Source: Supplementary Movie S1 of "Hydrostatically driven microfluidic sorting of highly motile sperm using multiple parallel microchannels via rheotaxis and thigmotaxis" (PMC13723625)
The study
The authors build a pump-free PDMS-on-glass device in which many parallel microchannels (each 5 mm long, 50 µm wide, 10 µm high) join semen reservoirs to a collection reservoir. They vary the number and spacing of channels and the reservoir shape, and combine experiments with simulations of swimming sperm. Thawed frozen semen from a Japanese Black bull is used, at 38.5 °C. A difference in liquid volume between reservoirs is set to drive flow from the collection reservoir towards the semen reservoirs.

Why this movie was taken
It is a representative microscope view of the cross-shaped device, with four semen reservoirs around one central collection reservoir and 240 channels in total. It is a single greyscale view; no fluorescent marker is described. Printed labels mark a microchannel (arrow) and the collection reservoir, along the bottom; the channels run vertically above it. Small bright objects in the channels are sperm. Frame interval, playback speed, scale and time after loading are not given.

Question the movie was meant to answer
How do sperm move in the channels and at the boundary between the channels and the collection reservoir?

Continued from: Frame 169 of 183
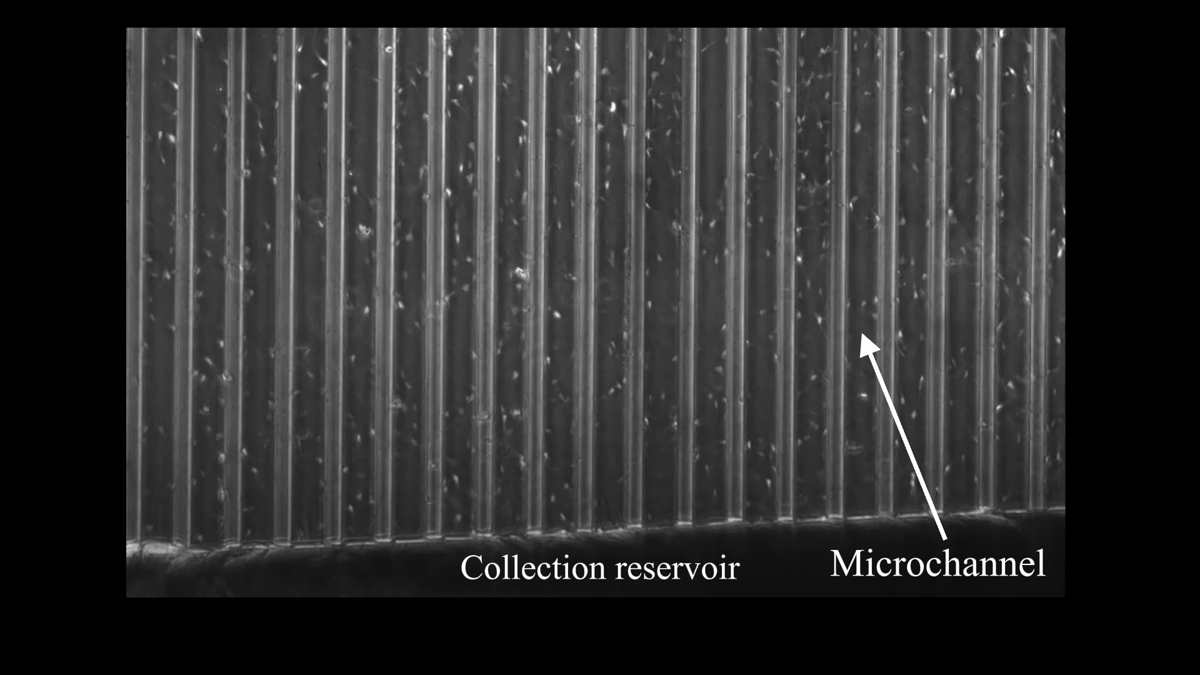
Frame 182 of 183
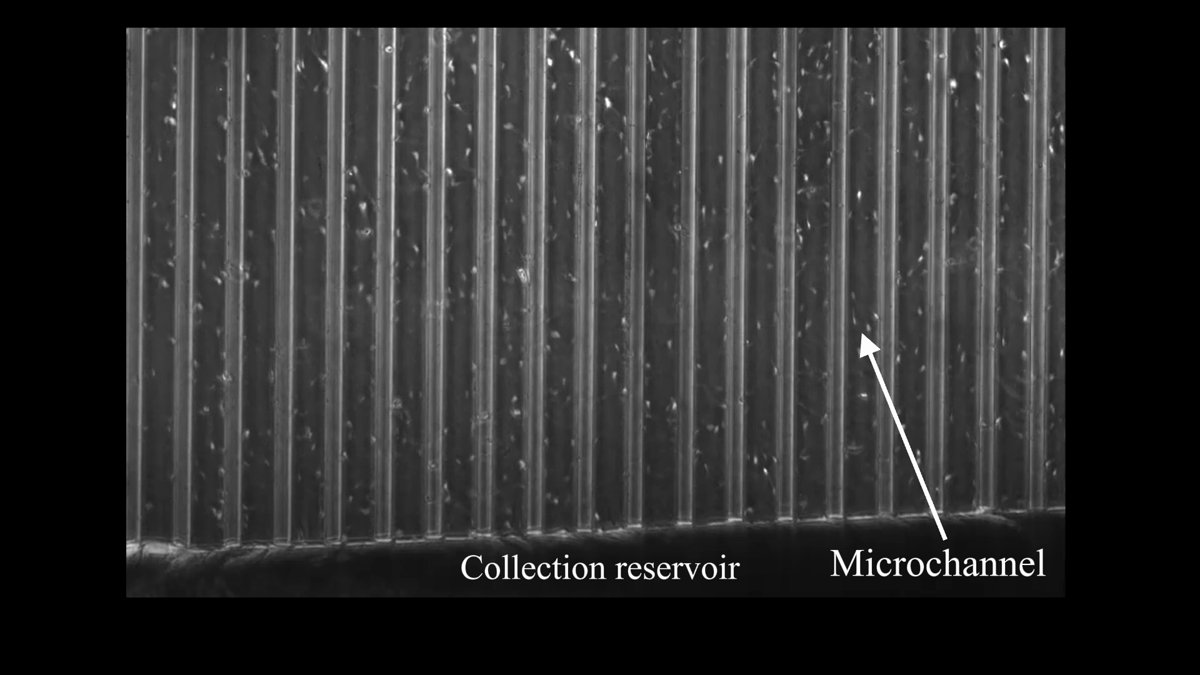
The bright sperm that met the ring-shaped body has slid past it rather than being captured. It emerges on the side away from the collection reservoir and opens a gap of two to three head lengths without clear reversal, so the merging was overlap or, at most, brief contact. It slows only slightly in passing.

The wall-side sperm two channels inward retreats by about two head lengths, as does a bright cell near the outer end of the array. These losses do not mark a shared drift: other sperm advance at similar speed at the same time, and retreating cells commonly show a tail trailing towards the reservoir, so most are probably swimmers facing downstream.

A thin oblique strand in the ring-shaped body's channel leads to a body at the opposite wall, so it cannot be used to tell which way the stationary cell near its other end faces.

The central clump turns more lengthwise and hardly travels. Sperm still reach some channel mouths and vanish there, but their fate in the dark reservoir cannot be seen.

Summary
The device uses the sperm's own swimming for sorting. Dynein-driven flagella push cells along narrow channels, while a designed flow should run from the collection reservoir towards the semen. In other work, bull sperm in shear flow swim upstream along walls, best at intermediate shear, while flow that is too fast carries them downstream (PMC4031982).

Here the sperm form two interpenetrating streams from frame 1 to the end. In every interval, cells advance towards the collection reservoir and retreat from it, passing within single channels (clearest at 103–142 beside the central clump). Both streams cover typically one to one and a half head lengths in ten frames, about 12–14 µm if the channels are 50 µm wide. Retreating cells are slightly faster. Their tails, where seen, mostly trail towards the reservoir, so they swim away head first. About one tracked cell in six barely moves. Some sperm stop and restart (79–96), others slow and resume (149–159), and one slid past a fixed ring-shaped body (159–182).

The central clump held its place until about 38, crept away from the reservoir until about 60, paused until about 90, then slid some six head lengths towards it by 182.

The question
Within channels, sperm swim both ways at similar speeds, with neither direction strongly dominant: advancing cells make up a modest majority of tracks, while brightness-based motion is about even. This fits self-propulsion in weak flow. A retreat about 15% faster than the advance would fit slow flow in the designed direction, well below swimming speed, but flow was not measured independently. No group of cells drifts together as washed-out dead sperm should.

At the boundary, sperm do not pile up. Advancing cells reach the mouths, often at a corner along a wall, and vanish at the edge (27–33, 84–94, 128–145, the last in the arrowed channel). Others appear at the edge and swim inward with tails trailing towards it (36–44, 92–112). At least 18 arrivals and 18 departures could be tracked. Vanishing probably means exit, and entry may mean return, but turning at the edge is not excluded because the reservoir shows no sperm.

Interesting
First, motile cells face both ways, so in this view motility alone does not decide collection. Flow may be too weak for strong rheotaxis. I am confident of the two streams, less so of the cause. Passive beads, and the same view at larger volume differences, would test it.

Second, traffic at the mouths runs in both directions, so collected sperm might re-enter channels. I am confident that cells swim inward from the edge but not of where they came from. Focusing into the reservoir, or labelling cells there, would show whether they return.

Third, the clump moved first one way and then further the other while fixed bodies stayed still, so live cells within it may pull it. Immobilised-sperm aggregates would be the control. Some attached cells also kept changing angle (38, 58), suggesting tentatively that motile sperm are lost to adhesion; viability staining would show whether they are alive.

